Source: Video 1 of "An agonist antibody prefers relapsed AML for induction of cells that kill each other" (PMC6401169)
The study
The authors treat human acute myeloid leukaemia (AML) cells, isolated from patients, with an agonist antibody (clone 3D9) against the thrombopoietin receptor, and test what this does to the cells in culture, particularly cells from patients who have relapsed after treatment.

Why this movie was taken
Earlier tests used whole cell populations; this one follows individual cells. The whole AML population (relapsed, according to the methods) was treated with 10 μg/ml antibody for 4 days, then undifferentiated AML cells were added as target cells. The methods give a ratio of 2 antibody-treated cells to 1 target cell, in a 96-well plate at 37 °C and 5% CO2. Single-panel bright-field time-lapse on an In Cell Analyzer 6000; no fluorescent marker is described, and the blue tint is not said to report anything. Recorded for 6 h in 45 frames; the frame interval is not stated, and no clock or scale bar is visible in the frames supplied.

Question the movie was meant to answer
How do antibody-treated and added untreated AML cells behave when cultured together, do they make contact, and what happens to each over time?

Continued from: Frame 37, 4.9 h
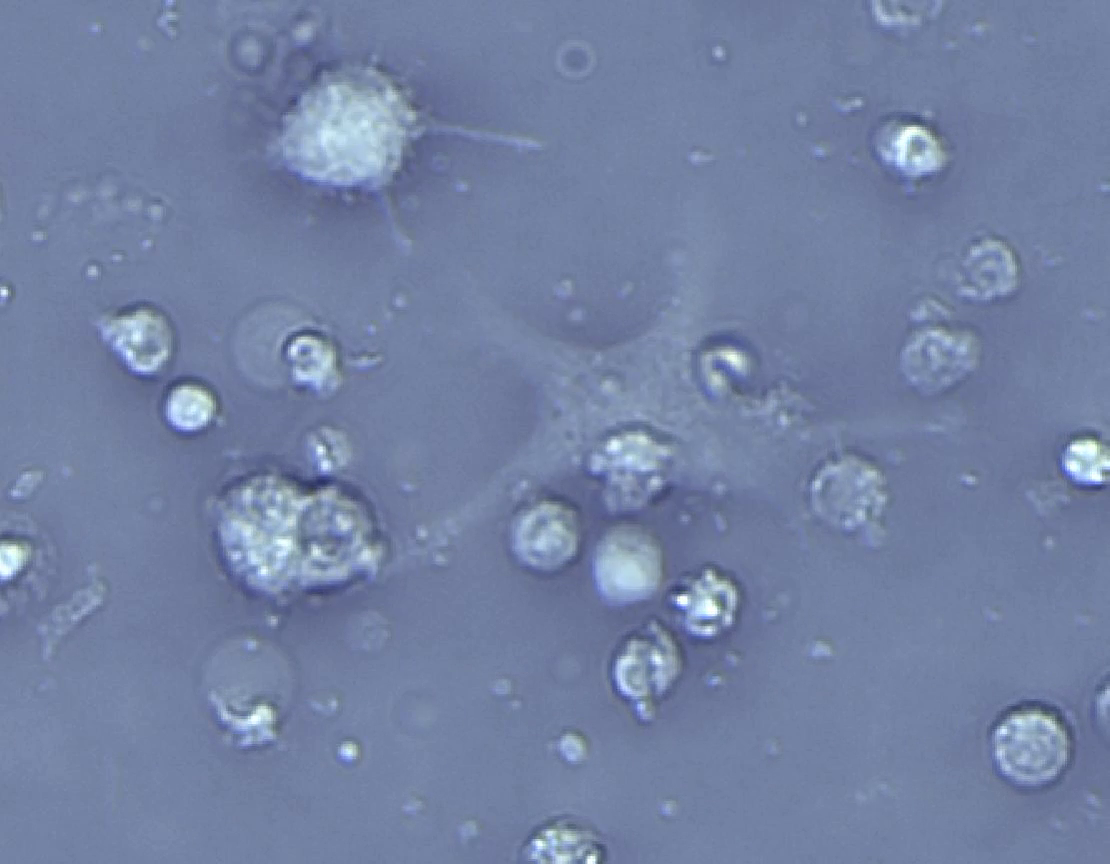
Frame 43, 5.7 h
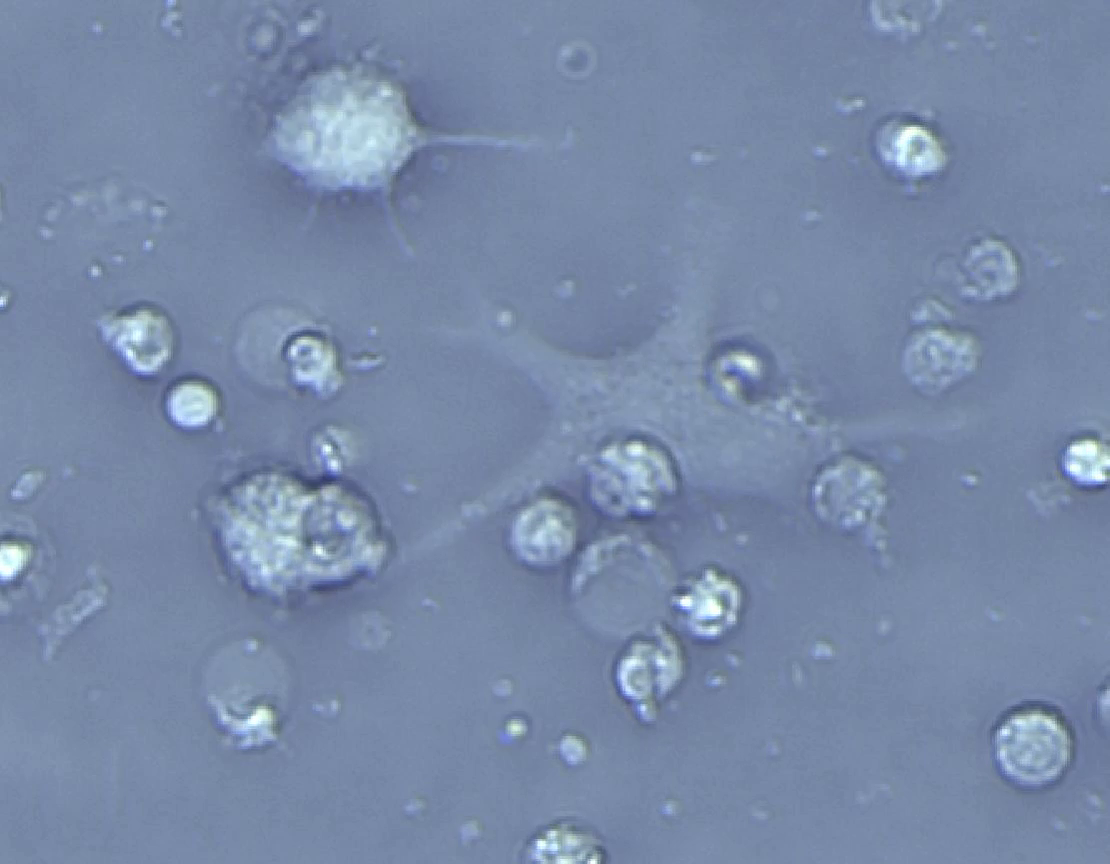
The dying cell beside the spread cell finally bursts, completing a death that began with blebbing about 3.7 hours ago. It stays a smooth, dense ovoid through 5.6 h; one frame later it is a much wider, pale ghost with a thin granular crescent at one edge. Membrane failure, with water entering and dense contents escaping, best explains so abrupt a loss of contrast. This is secondary necrosis, the usual end of apoptotic cells that no phagocyte removes (PMC12401683). The lumpy body had come to lie against it, but the cell was already committed to dying, so this contact need not have caused the rupture. The other pale, clump-bearing cells present from the start probably died similarly.

The lumpy body rounds into a clear-edged, vesicle-filled sphere at the spread cell's margin. That again fits a separate cell and weakens my apoptosis reading, since the blebs seem to have been reabsorbed. The spread cell keeps its arms and shows no new uptake; the clump-containing cell slips slightly outward. The upper thick cell's lower process extends briefly toward the spread cell at 5.0 h, then shortens, while its body tapers into the spike.

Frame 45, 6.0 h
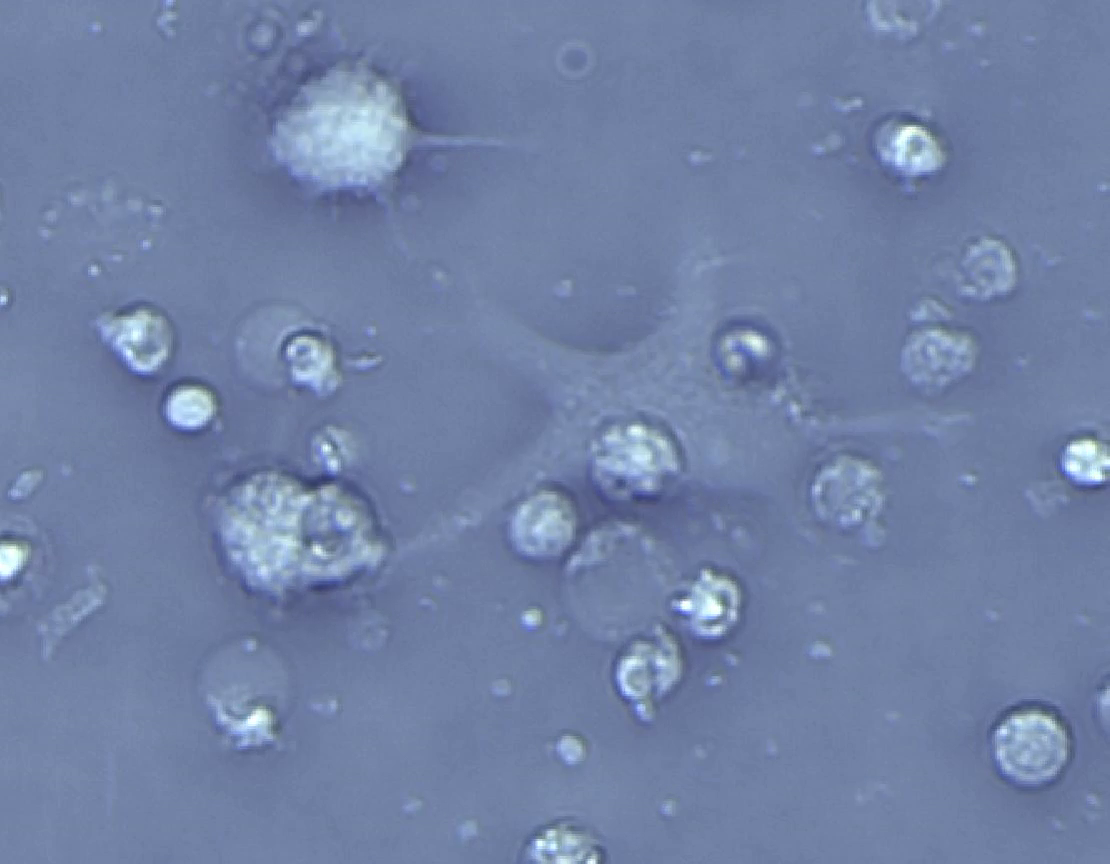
The burst cell has become a stable ghost: its outline widens slightly and its granular crescent fades, as expected when a ruptured membrane lets the remaining contents disperse. The vesicle-filled sphere edges away from it onto the spread cell, its outline intact. The round neighbour also keeps its outline, though its interior hardly moves, so I cannot say that it is healthy.

The upper thick cell's spike fades at its tip and its lower process thins to a thread, so contact with the spread cell is still unproven. The spread cell frays its upper arm and keeps its arm toward the polygonal cell's remains, without visible uptake.

Those remains stay dense, granular and sharply bounded, unlike the ghost, but their granules have been almost motionless for well over an hour. The living anchored cells rearrange theirs from frame to frame, so the polygonal cell is most probably a condensed corpse.

Over six hours, cells touch and part, two round cells stay against the spread cell for hours, one small cell clearly dies and the polygonal cell very probably does. Contact-dependent killing remains possible, but neither the killer nor the target's identity is established here.

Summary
Leukaemic blasts are normally round and loosely attached. In this mixed culture a few large cells, probably matured under antibody, instead anchor and extend processes, apparently by actin growth at tips and actomyosin contraction between adhesions. From 0 to 2.6 h the polygonal cell and the thin spread cell repeatedly exchange protrusions, and the polygonal cell's process overlaps the spread cell's arm. The upper thick cell keeps one spike of nearly constant length throughout. Some small round cells drift past, while others settle against the spread cell.

At about 2.0 h a pale oval cell near the spread cell turns knobbly. It forms connected lobes (3.1–3.5 h), becomes one ovoid by 4.4 h and loses its contents at 5.7 h, leaving a ghost. This fits apoptosis followed by secondary necrosis. At 2.7–2.9 h the polygonal cell collapses into two granular lobes, which condense and stop rearranging by about 4.2 h, so it very probably died. The spread cell stays active and keeps its arm near those remains. A lumpy body crosses the spread cell and returns to its lower margin; the spread cell's own nucleus, visible beside it from about 2 h, shows that this is something else, probably another cell.

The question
The movie answers this partly. Close encounters are common and some last. The polygonal and spread cells' processes overlap from 0.0 to about 2.6 h. A crescent-bright round cell stays on the spread cell's flank or shoulder throughout, and another rests against its lower corner from about 1.9 h to the end, gaining a pale knob by about 3.7 h and a coarser interior by 4.6 h. Bright-field cannot separate adhesion from overlap. Fates differ: one small cell dies (2.0–5.7 h), an anchored cell collapses (2.7–2.9 h), and several round cells keep their outlines, although some of those are so still that they may already be dead. No frame shows a process gripping the dying cell before it blebs, and no new engulfment is seen. Without labels or an untreated control, treated killer, untreated target and spontaneous death cannot be distinguished. The paper's second recording also used antibody-treated cells, so it is no control; there too, round cells cluster on a spread cell. An agonist antibody to this receptor has been reported to make AML cells natural-killer-like and able to induce apoptosis in undifferentiated AML cells (PMC8073236). Contact-dependent killing is compatible with this movie, but not demonstrated by it.

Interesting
1. The polygonal cell, probably treated, collapses without a visible attacker, then condenses into two still lobes. Death is likely, by lysis or violent blebbing; whether one lobe is another cell is unclear. I am confident of the collapse, less so of its cause. Membrane-impermeant DNA dye, a caspase reporter and labelled chromatin would distinguish these.

2. The spread cell looks dendritic- or macrophage-like, yet clears neither the nearby remains nor the ghost in six hours. Maturation may have changed its shape without giving it full phagocytic function, or the corpses may lack uptake signals. Confidence is moderate for absent visible uptake, low for the reason. Feed pH-sensitive labelled apoptotic cells and stain for annexin V.

3. The lumpy body crosses the spread cell to its far edge by 3.5 h, returns, roughens, then becomes smooth by 5.7 h, while the nucleus stays in place. It could be a living cell crawling on or carried by the spread cell, or one taken inside before filming began. I favour a separate cell but cannot tell above from within. Two-colour membrane labels and confocal sections would decide; myosin inhibition would test the transport.

